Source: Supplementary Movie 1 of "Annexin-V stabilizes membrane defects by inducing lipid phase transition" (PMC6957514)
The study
The authors use high-speed atomic force microscopy (HS-AFM), fluorescence methods and simulations to ask how annexin-V (A5), a protein that binds negatively charged lipids when calcium is present and assembles into flat 2D lattices, affects the membrane beneath it. The system is cell-free: purified A5 (from human placenta) on synthetic membranes.

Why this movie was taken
To follow the border of a finite A5 lattice. An isolated DOPC/DOPS (50:50) membrane patch lies on mica in pH 7.4 buffer with 2 mM calcium; A5 at 0.1 µM was chosen so that the lattice covers only part of the patch. Single panel, no fluorescence: colour shows surface height, brighter being higher. Mica is the dark background, bare membrane is brown, and the A5 lattice, about 2.5 nm above the membrane, is the palest. Field 400 × 400 nm; 0.3 s per frame; printed clock 0.0 to 48.6 s.

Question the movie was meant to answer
Does the border of a finite A5 lattice change over time, and if so, where and how?

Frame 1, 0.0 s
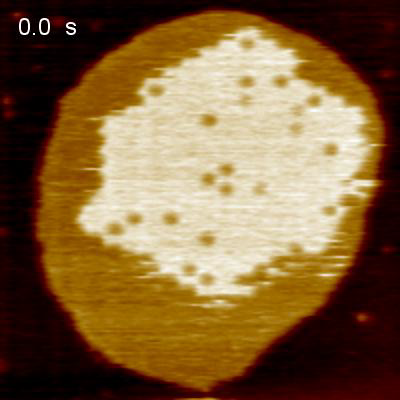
The annexin-V (A5) here has assembled into one finite 2D lattice covering roughly half of an isolated DOPC/DOPS patch, leaving a rim of membrane that is bare or holds A5 too mobile to resolve. Calcium bridges A5 to the negatively charged phosphatidylserine headgroups. From other work, bound A5 forms trimers that pack into crystals, commonly a p6 lattice with a 17.7 nm repeat whose gaps can each hold an extra, non-p6 trimer (PMC9778525). The scattered pits, about 15 nm wide, are probably cavities lacking that central trimer. The closest ones sit about 20 nm apart on the nominal scale, somewhat over the published repeat, which scanner calibration could explain. The fainter ones may be occupied for only part of the scan.

Interior trimers are held by neighbours on all sides, whereas those at the border have fewer contacts and should exchange more easily with A5 on the membrane or in solution. The movie tests whether this makes the border move.

At this moment the interior is continuous and the border is stepped, with some fairly straight stretches that suggest crystal facets. Along the lower-right border, ragged clusters and high streaks only a scan line or so thick extend onto the bare membrane. Streaks like these mark membrane-bound A5 too mobile to image in earlier HS-AFM work (PMC6255864), so A5 here probably diffuses or binds and leaves within one 0.3 s frame. One frame cannot establish exchange, nor net growth or shrinkage.

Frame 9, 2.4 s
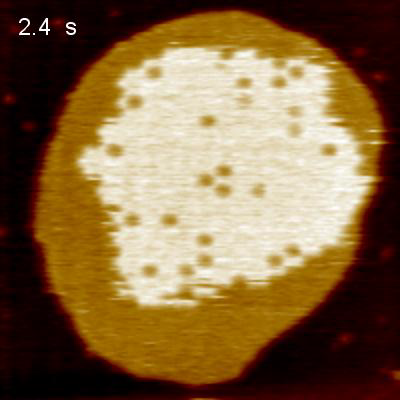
The lattice is exchanging A5 along its border while its core stays put. In 2.4 s the top point and left-hand corner have dissolved, the corner by roughly 35 nm, while new lattice fills the upper-left and lower-left flanks. The upper-right side gains a corner just above a stretch that recedes. Gains exceed losses between these two frames by about 6% of the lattice area, so attachment is slightly ahead here, although coverage also jitters by a few percent from frame to frame.

The interior pits, including the central triplet, keep their positions, which rules out rotation or sliding of the whole lattice and supports the idea that border trimers, with fewer neighbours, leave more easily. Advances of 20-35 nm, one to two lattice repeats, over whole flanks imply that many trimers joined; whether they came from solution or from mobile A5 on the membrane is unresolved.

Near the border, pits appear and vanish as lattice forms and dissolves, so new lattice probably often closes before every cavity gains its central trimer. Several interior pits stay faint throughout, consistent with rapid, repeated occupancy but not proof of it.

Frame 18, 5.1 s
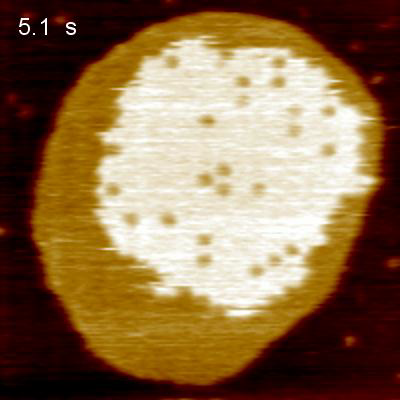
The A5 border keeps turning over around a fixed core. Between 2.4 and 3.0 s the lower-left corner dissolved along with its two pits, a loss of probably some 20 or more trimers, leaving a straighter, stepped diagonal edge. The left-hand point lengthened, then collapsed. Lattice later spread along the bottom and back into the upper-right notch, while the lower-right flank retreated. Total coverage changed little, so A5 is still near balance between attachment and detachment.

The upper-right flank is the most telling. It filled, receded and filled again, and pits returned at the same spacing from the unmoved interior ones, but a site that was open in the first fill is closed in the second. A5 therefore probably regrows in register with the surviving crystal while central-trimer occupancy is reset, which supports reading pits as empty cavities. The interior pits stay put, including the central triplet. That trimers leave faster at protruding corners because they have fewer contacts is plausible but not measured here.

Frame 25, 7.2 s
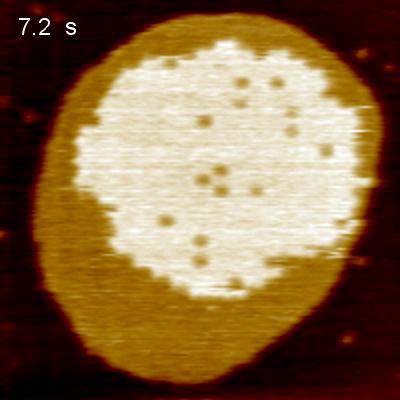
A5 is still exchanging along the whole border, and this interval shows how exchange repairs vacant cavities. On the lower-left flank, a vacancy lay inside the lattice at 5.1 s, became exposed as the border retreated past it at 5.7 s, and by 6.3 s the regrown lattice covered that site with no pit, so A5 probably refilled the cavity as it reassembled. The row of three pits on the lower-right flank was lost as well, but that flank remains retreated at 7.2 s.

Elsewhere the left flank advanced by roughly 20 nm, mostly after 6.0 s, and the right flank also gained, while the bottom tip retreated by nearly 20 nm. Losses and gains still look roughly balanced.

The central triplet and its open neighbours persist, consistent with vacancies being erased more readily where lattice dissolves and regrows. One upper interior pit stays shallow throughout, but its depth varies no more from frame to frame than that of other pits. It shows no visible filling or emptying away from the border, although exchange faster than a frame could leave it shallow.

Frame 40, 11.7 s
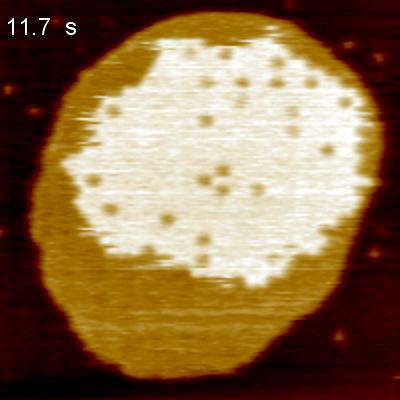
The A5 border keeps dissolving and re-forming around a fixed core, and this interval shows that exchange creates vacancies as well as erasing them. At the top, a closed site lay inside the lattice at 7.2 s; a notch cut down to it by 9.6 s, and when lattice refilled the notch by 10.2 s that site was an open cavity, still open at 11.7 s. This qualifies my earlier emphasis on repair: regrowth probably resets central-trimer occupancy in either direction.

The left flank repeats the lottery. A point extended by 8.7 s and was gone by 9.6 s; new lattice then carried two pits at 10.2 s, but different sites were open at 10.8 and 11.7 s, displaced by about 20 nm, one lattice repeat. That supports regrowth in register with the crystal.

The upper-right flank gained lattice while the upper-left corner and parts of the lower border retreated, so coverage stays roughly balanced. The central triplet did not move, although more pits now lie near the border.

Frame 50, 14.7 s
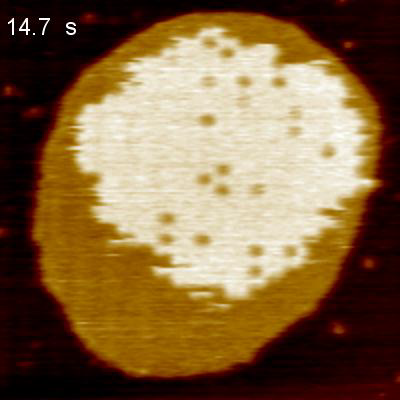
A5 dissolves and rebuilds around the same surviving core, and two neighbouring vacancies on the left flank show that regrowth can close a cavity or leave it open. The upper vacancy was lost when the border cut past it at 12.6 s, and by 13.2 s lattice covered the site with no pit. The lower one was swallowed by a notch 30-40 nm deep at 13.8 s. When A5 refilled that notch by 14.1 s, a pit stood at the same site, so regrowth was again in register. The border cut past it once more at 14.4 s, and by 14.7 s the site was closed. Refilling within one 0.3 s frame suggests a ready supply of A5, perhaps partly mobile on the membrane, though binding from solution is not excluded.

The lower-left flank ends roughly 20-25 nm back while the upper-left fills in, so loss and gain remain roughly balanced. New vacancies appear along the lower border, but the central triplet persists, as expected if complete contacts stabilise interior trimers.

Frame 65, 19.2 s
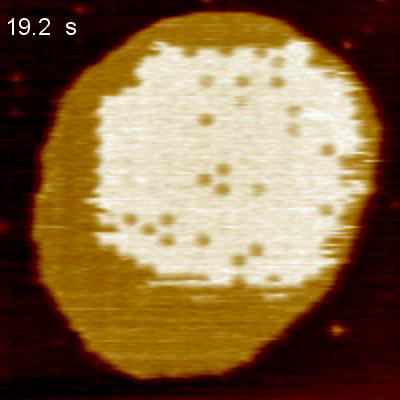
A5 now leaves and rejoins along different flanks, so the lattice changes outline while coverage stays roughly balanced. The top point, with its two vacancies, dissolved between 16.8 and 17.7 s, and the left point was gone by 19.2 s, about 20 nm back. Meanwhile lattice filled the lower-left and lower-right flanks.

The left border is now nearly straight for about 100 nm, parallel to a row of nearest-neighbour cavities. The top edge is notched roughly every 35 nm, close to the √3 spacing expected between rows if the repeat is 20 nm; some notches are probably cavities cut open. Crystal geometry therefore seems to guide where A5 comes off. Before the left flank retreated, vacancies flickered there at three sites one repeat apart, again in register.

On the lower left, two sites closed at 17.7 s were open by 18.6 s and stayed open as lattice grew outside them. The border had cut back to the outer one at 18.0 s, and the inner one opened in that same frame, one repeat from the new edge, so their central trimers probably left when the border reached or neighboured them. The central triplet persists.

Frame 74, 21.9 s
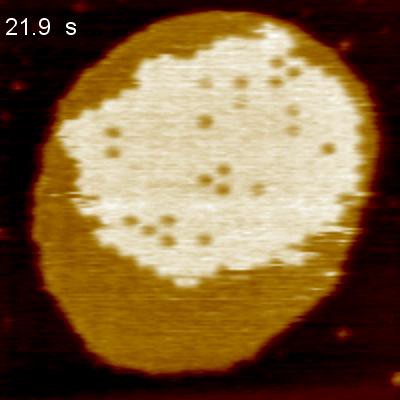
A5 has shifted its growth to the left flank while it dissolves along the lower right, leaving the core and its central triplet in place. The straight left border of 19.2 s advanced to a point about 40 nm further out, and the lower-right corner retreated by roughly 25 nm.

This interval shows how interior vacancies can arise. Two cavities one repeat apart were closed near the left border at 19.2 s and open by 19.5 s, when they still lay just inside the straight edge. They stayed open as lattice grew outside them, burying them up to 50 nm behind the new point. Vacancies deeper in the core may be similar relics of an earlier border. Along the lower flank, by contrast, a cluster of vacancies kept changing and was entirely gone by 21.9 s.

At 20.1 s the left and lower flanks ran nearly straight, meeting near 120° and parallel to the cavity rows. That strengthens the case that p6 packing guides where trimers join and leave.

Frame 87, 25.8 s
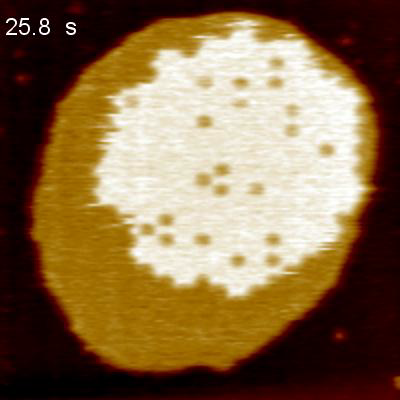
A5 reverses its recent growth: the left flank dissolves by up to about 45 nm while lattice rebuilds by nearly 30 nm along the lower right, around an unmoved central triplet. Coverage stays roughly balanced.

The pair of vacancies buried on the left shows that burial lasts only until the border returns. The upper one closed by 23.1 s as the edge came close, while the lower stayed open until the edge reached it at 25.2 s; by 25.8 s lattice without a pit covered its site. On the lower right the opposite happened: a site closed at 23.1 s was open near the edge by 24.0 s, then remained open as A5 grew beyond it. Border turnover therefore probably sets occupancy, and the surrounding lattice preserves it.

Lower-left lattice appeared separated from the main crystal by a bare gap at 23.1 and 24.0 s. It may be a fragment, but line-by-line scanning could also split lattice that was changing mid-frame.

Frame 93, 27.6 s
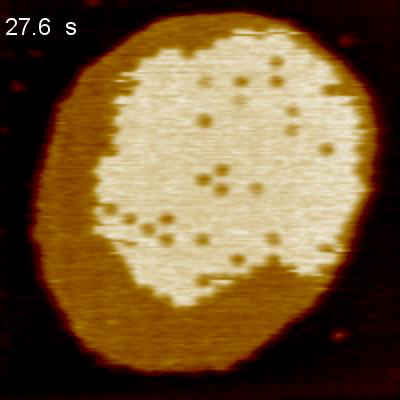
A5 rebuilds outward along the lower-left flank by about 30 nm, while the lower border between the bottom tip and the lower-right corner dissolves. Coverage stays roughly balanced.

On the lower left, new lattice extends the existing vacancy trio into an outward row, with two more open cavities spaced one repeat apart. The inner one was open at 26.1 s, covered without a pit at 26.4 s while the border cut in close beside it, touched by the border at 26.7 s, and open again from 27.0 s. An upper-left site shows the other outcome: open at 25.8 s, lost as the edge retreated, open again at 26.7 s, but closed by 27.3 s. The same positions are thus rebuilt within about a second, with central-trimer occupancy probably decided anew each time.

On the lower right, an open cavity at 25.8 s has become a notch where the retreating border reached it, strengthening the idea that some notches are cavities cut open. The central triplet remains unchanged, as expected for trimers enclosed by neighbours.

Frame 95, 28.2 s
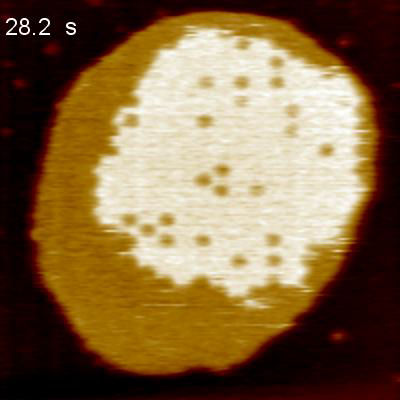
A5 reshapes the lower border within two frames, and its notches now swap places with cavities. The notch on the lower right at 27.6 s had closed into an open cavity at the same site by 27.9 s, with lattice rebuilt about 25 nm beyond it. This strengthens the reading that some notches are cavities without their outer wall. The bottom tip dissolved by about 20 nm by 27.9 s; short high streaks left beyond the border there are probably A5 detaching or binding only briefly. By 28.2 s one notch along this border had filled, while a neighbouring one opened where a cavity stood at 27.6 s.

On the upper left, the border cut back to a closed site by 27.9 s and rebuilt around it as an open cavity by 28.2 s, so occupancy was again probably reset by turnover. The lower-right corner retreated as the top edge gained, keeping coverage near balance. The central triplet is unchanged.

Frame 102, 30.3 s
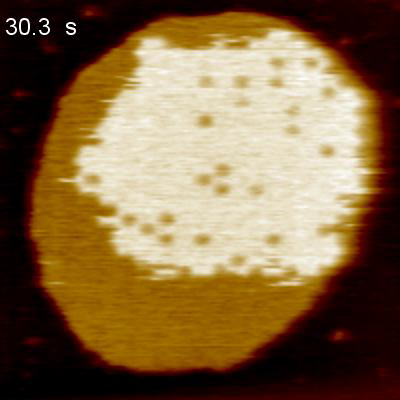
A5 dissolves along the top edge and bottom tip, each retreating about 20 nm, while lattice rebuilds by about 30 nm on the left flank and 20-25 nm at the upper left and lower-right corner. Gains outweigh losses, so coverage rises by a few percent.

The upper-left cavity that was newly open at 28.2 s did not last: it stayed open until 28.8 s, the border had cut into it by 29.4 s, and by 29.7 s lattice covered the site without a pit. Lattice then extended about 20 nm beyond the left flank between 30.0 and 30.3 s, enclosing a new open cavity. Rebuilding within a frame again suggests a ready supply of A5, and turnover again probably reset the occupancy.

On the lower right, a notch at 28.8 s became an enclosed cavity by 29.4 s and a notch again by 30.3 s. The same site thus gains and loses its outer wall, which fits trimers binding weakly at the border. The central triplet is unchanged, and so is the lower-left vacancy cluster, although the border nearby keeps shifting.

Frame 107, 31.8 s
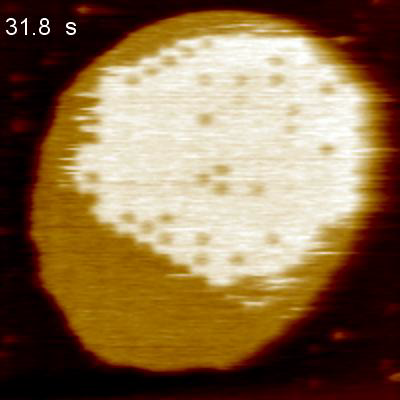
A5 moves lattice from its lower flanks to its upper-left side, leaving the core and central triplet in place. The lower-right corner dissolves by 30.9 s and the lower-left flank retreats to a straight edge beside the existing vacancies. Between 31.5 and 31.8 s the upper-left flank then advances by about 25 nm, so coverage stays roughly balanced.

This new lattice carries a row of about five open cavities spaced one repeat apart just inside its border. Trimers probably build the frame faster than central trimers fill it, consistent with a ready supply of A5. The row and the lower-left edge lie about 60° either side of the nearly vertical left flank, again pointing to p6 geometry. All pits, including the triplet, look shallower and the right edge is smeared, which marks poorer tip tracking rather than filling.

On that row, one site was open at 30.6 and 30.9 s, was reached by the border, and reopened at 31.8 s. The left-hand cavity likewise vanished as the border cut in at 30.6 s and was open again at 30.9 s. Regrowth is therefore in register, and it can restore a vacancy as well as erase one.

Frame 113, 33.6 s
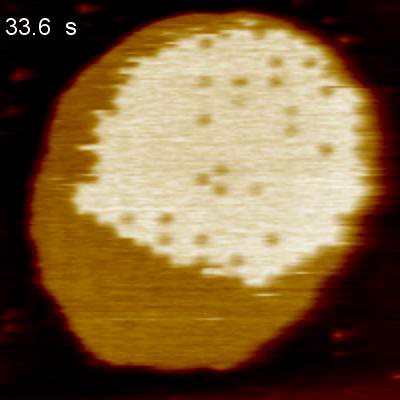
A5 tears down the upper-left lattice almost as fast as it was built: most of the five-vacancy row was gone by 32.1 s, one frame after it appeared. That flank regrew by 33.0 s, then receded again, ending roughly 20 nm behind its 31.8 s position. Lattice advanced by up to about 20 nm at the lower right. The lattice area appears to fall by a few percent, but poor tip tracking smears the right edge and makes every pit shallow until about 33.3 s, so the balance is uncertain.

On the left flank, sites flickered at one-repeat spacing. The site just above the left-hand cavity was open at 32.4 s, cut into a notch by 32.7 s and closed by 33.0 s. The left-hand cavity itself stayed open until 33.3 s, then became part of the border by 33.6 s.

The lower-left border reached two neighbouring vacancies around 32.4 s; at 33.6 s, with pits deep again, one was open and the other closed. Occupancy is therefore probably decided site by site as A5 rebuilds the frame. The central triplet is unchanged.

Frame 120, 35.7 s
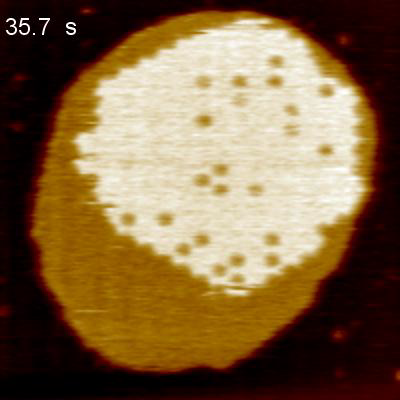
A5 trims back a protruding corner and fills recesses, giving the left side a faceted outline. The left point of 33.6 s had dissolved by 34.2 s, about 20 nm back, while the flank above it advanced by about 25 nm. Together they left a nearly vertical edge over 100 nm long that lasted until 35.4 s, meeting its neighbours near 120°, again consistent with p6 packing guiding attachment. By 35.7 s a new point had grown about 20 nm outward.

The lower-left border cut into two vacancies around 34.8 s; one site reopened by 35.7 s and the other closed, again suggesting occupancy is decided site by site. On the lower flank, a cavity became a notch by 33.9 s and was enclosed again by 34.8 s. The top edge, ragged at 35.4 s, was rebuilt without open cavities by 35.7 s, so rapid growth does not always leave vacancies.

The lower-right corner retreated by roughly 25 nm, mostly after 35.1 s. The central triplet is unchanged.

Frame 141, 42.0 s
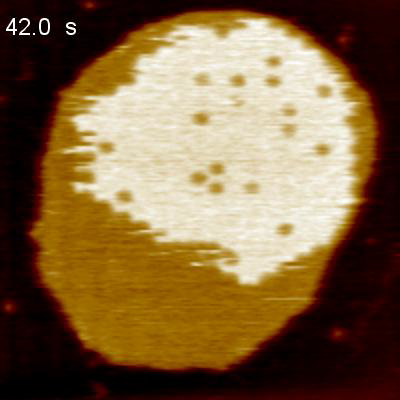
A5 sheds its lower-left flank and erases that cluster of vacancies, while the core and central triplet stay fixed. Two of these vacancies stayed open until the border reached them at about 39.3-39.6 s, and by 39.9 s regrown lattice covered both sites without a pit; at mid-flank the border ends about 30 nm back. The lower-right and upper-right flanks gained only 10-15 nm, so losses outweigh gains and coverage falls by several percent.

New vacancies form near the border. On the left, one cavity, open near the edge at 37.8 s, still looked open as A5 grew about 35 nm beyond it by 39.9 s, and lies near the border again at 42.0 s. On the lower right, a site closed until 37.5 s stood open at 37.8 s, less than one repeat from the edge, and stayed open as lattice grew some 30 nm beyond it. This supports border turnover setting occupancy and enclosing lattice preserving it.

At 40.8 s A5 had a nearly vertical left facet and a stepped lower-left edge some 170 nm long, both close to the cavity rows. By 42.0 s the left edge was ragged and a bay had opened above it, so facets are transient.

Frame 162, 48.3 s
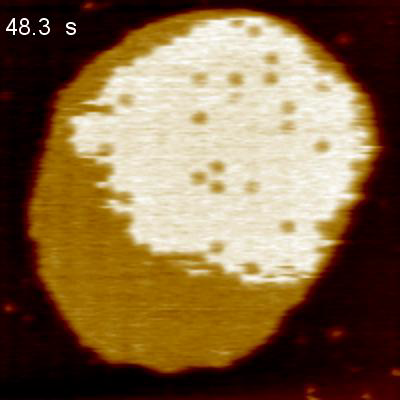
A5 now dissolves by roughly 25 nm on the left flank, just below the left point, while lattice rebuilds by about 15 nm along the lower left and by about 20 nm at the upper left and lower right. Gains are about twice the losses, so coverage recovers by roughly 5% as the movie ends.

New lattice on the upper left carried a staggered group of vacancies by 45.0 s, but this soon thinned out. One site, open since 43.2 s, remains inside the lattice at 48.3 s; its neighbour, open at 48.0 s, is now a notch, again fitting a cavity without its outer wall. Lower on the left flank, a cavity was lost by 44.1 s when the border cut to it, reopened by 45.0 s, was lost again by 47.4 s, and is now an indentation at the same position, so regrowth stayed in register.

The central triplet has kept its arrangement for 48 s, with a slow shift of the whole lattice of under 10 nm, while the border advanced and retreated repeatedly. This answers the movie's question: exchange is concentrated at the border, probably because trimers there have fewer contacts, and most of the interior frame persists.

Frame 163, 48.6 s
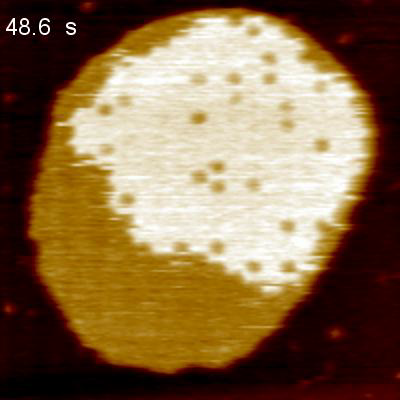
A5 closes the movie by rebuilding the outer walls of vacant cavities. In this single 0.3 s frame, the upper-left notch and the lower-left indentation of 48.3 s both become enclosed cavities at the same sites. This is the clearest support yet for reading such notches as cavities without their outer wall, and for regrowth in register.

On the lower right, a site crossed by dark streaks at 48.3 s is now an open cavity, about 35 nm (√3 repeats) from its neighbour; A5 there was probably changing mid-scan. The bay above it has narrowed to a notch, also about 35 nm from an interior cavity. Elsewhere A5 leaves: the topmost cavity opens into a notch, and the upper-right edge is bitten back.

The central triplet is unchanged. Its persistence shows that the interior framework endures, although individual trimers replaced in place by identical ones would go unseen.

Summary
Annexin-V (A5) forms a calcium-dependent crystal on phosphatidylserine-rich membrane. This one covers a little over half of its patch, and its area varies by only about 2% (SD) around a steady mean. From 0.0 to 48.6 s the border dissolves and rebuilds repeatedly by 20-45 nm, often within a few 0.3 s frames, around a core that keeps its place: an area equal to 63% of the average lattice is never lost.

Growth and loss move from flank to flank: lattice fills the lower left at 27.6 s, has retreated there by 33.6 s, and by 48.6 s has left most of that side while extending toward the top and upper left. Some borders run straight for 100 nm or more and meet near 120°, as in a p6 crystal (20.1, 34.2-35.4 s).

Pits are probably cavities lacking their central, non-p6 trimer. Near the border they open, close and become notches. Over the whole movie 98% of pit sightings fall within 5 nm of a single hexagonal lattice, so new A5 joins in register. Border trimers probably leave more easily because they have fewer neighbours.

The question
The border changes continuously, and the movie shows this clearly. Each frame gains and loses about 4% of the lattice area; the total change is over three times what scan jitter produces at the patch's own edge. Change occurs around the whole perimeter but unequally: on the right, where only about 16 nm of membrane remains outside the lattice, the border wanders by about 5 nm (SD), against about 16 nm on the lower left, where about 100 nm is free. Running out of membrane probably limits growth on the right.

Attachment and detachment, not drift, cause this: the whole crystal shifts by less than 10 nm while its interior pits keep their spacing. Separately, the patch loses about 3% of its area as its lower and lower-right edges creep inward; this movie does not show why.

How the border changes is answered partly. Large sections come and go, often along lattice directions, but single trimers are not resolved and the source of incoming A5 is unknown. In-place exchange of interior trimers would be invisible. Poor tip tracking around 30-33.3 s makes pits shallow and coverage uncertain there.

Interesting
1. Cavities change only near the border. Of 375 switches between open and closed in well-imaged frames, all but a handful came when the border had been within one repeat; the exceptions are marginal in distance or belong to the shallowest pit. Nine interior cavities stay open throughout and 51 stay closed. Central trimers may therefore enter and leave mainly through an incomplete cage rather than from solution. Fairly sure of the pattern, less of the cause; blocked cavities or unseen brief fillings are alternatives. Test: add A5 and time the filling of interior and border vacancies.

2. Some pits stay faint at fixed positions, such as the one just right of the triplet and the one below and to the right of the upper interior pit. The faintest shows no resolvable switching between frames. They may exchange a central trimer within a frame, or hold something smaller or lower. Low confidence. Test: hold the tip over one site, or scan it with fast repeated lines.

3. A vacancy cut open at the border becomes a notch and is often re-enclosed (28.8-30.3, 48.3-48.6 s). About three in ten sites newly enclosed by lattice are open, and some are then buried (19.5 and 37.8 s). Buried vacancies may therefore record where the border once stood. Fairly sure of the conversion, less of the record, since returning borders erase it. Test: grow a lattice in steps and map vacancies against its past borders.

